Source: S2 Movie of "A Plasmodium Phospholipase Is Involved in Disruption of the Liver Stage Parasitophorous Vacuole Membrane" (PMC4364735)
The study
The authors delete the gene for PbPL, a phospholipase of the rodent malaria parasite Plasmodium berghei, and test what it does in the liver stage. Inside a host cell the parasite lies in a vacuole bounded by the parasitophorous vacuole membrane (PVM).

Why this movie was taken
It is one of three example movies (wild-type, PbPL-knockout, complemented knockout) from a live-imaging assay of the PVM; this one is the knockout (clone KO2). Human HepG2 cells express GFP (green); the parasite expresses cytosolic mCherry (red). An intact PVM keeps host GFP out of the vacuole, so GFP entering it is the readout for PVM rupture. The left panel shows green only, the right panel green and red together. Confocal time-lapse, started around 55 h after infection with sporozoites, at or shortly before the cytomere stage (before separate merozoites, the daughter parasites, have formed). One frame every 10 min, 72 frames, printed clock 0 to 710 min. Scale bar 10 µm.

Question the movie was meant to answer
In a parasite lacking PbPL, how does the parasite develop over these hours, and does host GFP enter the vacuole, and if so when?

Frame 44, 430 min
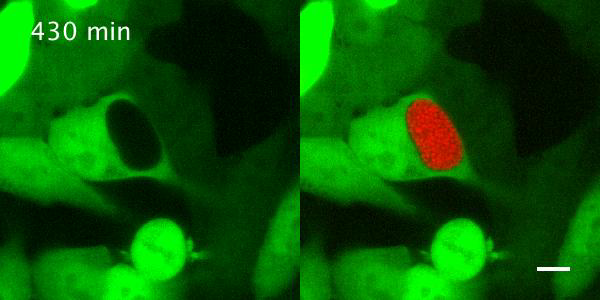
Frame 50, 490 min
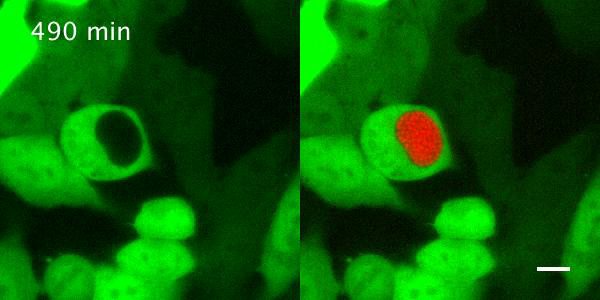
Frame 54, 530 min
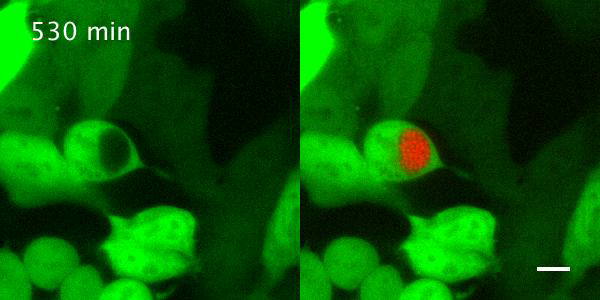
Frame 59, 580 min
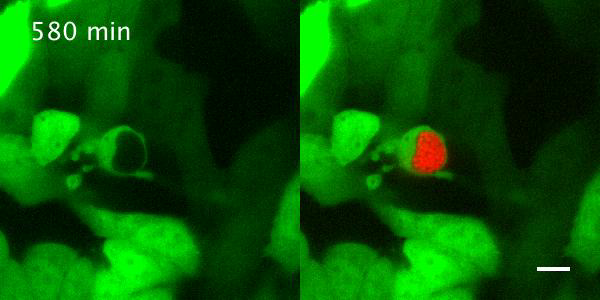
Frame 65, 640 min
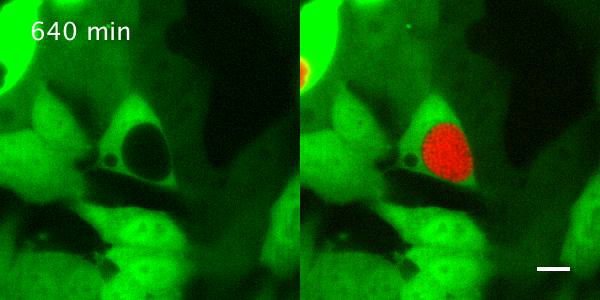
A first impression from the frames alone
The infected host takes longer from metaphase plate to cleavage than its uninfected-looking neighbours. Frames: the infected host shows a probable metaphase plate at 500-520 min but splits only at 570-580 min, about 70-80 min after the plate is first seen. Two neighbours go from plate to two cells in about 20-30 min (130-160 and 430-460 min), a third in about 40 min (480-520 min). They share the field and the light dose, so general phototoxicity is a weak explanation. Inference: the vacuole may obstruct spindle positioning or chromosome attachment and prolong the checkpoint, or mechanically slow furrowing. The earlier notes described the division but did not compare its duration. The sample is one infected cell against three others, at 10 min intervals.

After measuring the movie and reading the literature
Slow division of one malaria-infected liver cell
One malaria-infected liver cell took about 80 minutes from lined-up chromosomes to two cells, against 20 to 40 minutes in eight uninfected-looking cells, but a ninth uninfected-looking cell in a companion movie stayed stuck for over six hours, so the parasite cannot be blamed from this one case.

First, what is missing. The idea that the parasite's vacuole slows host division needs several dividing infected cells, a DNA or spindle label, and images through the full depth of the cell. None exists here. There is one dividing infected host, in one optical section, and neither companion movie has another.

What is seen is a slow division. The host, a human liver-tumour cell carrying a large malaria vacuole, still has nuclear outlines at 470-480 min, rounds at 490, shows a plate-like band at 500-520 and weakly at 530, and is two bodies at 580 min. That is about 80 min from plate to separation. Of nine uninfected-looking cells followed to the end in the three movies, eight took 20-40 min. So the first reader's numbers roughly hold, and a fourth fast neighbour in the same field, missed by that reader, agrees with them. All times are unblinded readings at 10 min intervals; three automated measurements failed on plates that are plainly visible.

What is not seen is which step was slow. As the cell rounds, the parasite's cross-section drops from 2535 to 938 pixels and later recovers, while a neighbouring region keeps its sharpness. The section leaves the middle of the host just as the plate fades. A vertical band at 570 min suggests that the chromosomes had turned by about 90 degrees and separated late, but that is inference.

The ninth uninfected-looking cell counts against the parasite as a necessary cause. In the complemented-parasite movie, a cell with no visible vacuole and no red above control holds a plate for about four hours, scatters its chromosomes and is still undivided after six. It shows that extreme delay happens in this assay without a vacuole. It is not a perfect control: it lies in another dish, touches a ruptured infected cell, and failed instead of dividing late. Also against my reading, none of the four uninfected divisions in the host's own field was slow. Light stress is possible, since strong blue light prolongs mitosis in other cells (PMC10620154), but the dose here is unknown.

The source paper's only figure of this assay, Fig 7, shows this cell before and after and skips the division; Figs 5, 6 and S4 do not score host division. The nearest paper opened shows Salmonella clusters physically blocking host cytokinesis and cites Chlamydia and latex beads (PMC4936369). The nearest Plasmodium study, Hanson 2015, is known only through a citation.

Verdict: one slow, imprecisely staged division; cause untested; variation or imaging stress is likelier than the vacuole.

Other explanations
(1) The vacuole hinders the spindle, alignment or furrow (first reader): about 0.15-0.2. For: slower than 8 of 8 uninfected-looking cells that completed division; large vacuole in the rounded cell; final division axis about 90 degrees from the first plate. Against: n=1, no label, division did complete, and 1 of 9 uninfected-looking cells was delayed far more.
(2) Prompt anaphase outside the imaged section, with only late or hidden furrowing: about 0.15. For: section leaves the cell middle at 490-540 min. Against: no furrow to 560 min, and a chromosome-like band at 570. Needs z-stacks; cannot be run.
(3) Pre-existing host abnormality such as two nuclei (two outlines seem present at 470 min): about 0.05. Needs a DNA label.
(4) Specific to the PbPL knockout: no evidence for or against, since 0 infected wild-type or complemented hosts divide in S1 or S3.

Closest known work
Nearest opened: PMC4936369. Salmonella microcolonies in the cleavage plane physically block host cytokinesis; it cites the same for Chlamydia inclusions, latex beads and fibres; infected cells did not arrest in mitosis. Same: an intracellular mass against host division. Differs: bacteria, failure with two nuclei rather than late completion.
PMC10996137 (opened): Toxoplasma causes aberrant mitoses and cytokinesis failure; it cites Hanson et al. 2015 as P. falciparum affecting mitosis and giving binucleated HepG2 cells. Hanson 2015 is the nearest Plasmodium study but could not be found or opened, so novelty against it is unchecked.
PMC2657910 (opened): a Chlamydia inclusion protein blocks host cytokinesis.
PMC10620154 (opened): strong 488 nm light prolongs mitosis in uninfected RPE1 cells (28.8 against 19.8 min).
PMC2946958 (abstract only): Theileria uses host spindles.
Left as new: only one timed division of a P. berghei-infected HepG2 cell; no timing of this kind was found in the 10 searches.

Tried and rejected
Three automated plate measurements failed and none supports or refutes the timing: an oriented dark-bar detector locked onto edges; an interior-restricted version scored most frames alike; fixed line profiles were contaminated by the vacuole and gave zero on a plate plainly seen in the bright control at 430 min. The timings are therefore unblinded visual readings. Drift in the whole field was not found, but a local focus change in the host was. Two lookups for Hanson 2015 failed. The first version of this report gave 40-50 min for the right-edge S2 cell; closer frames give about 40.

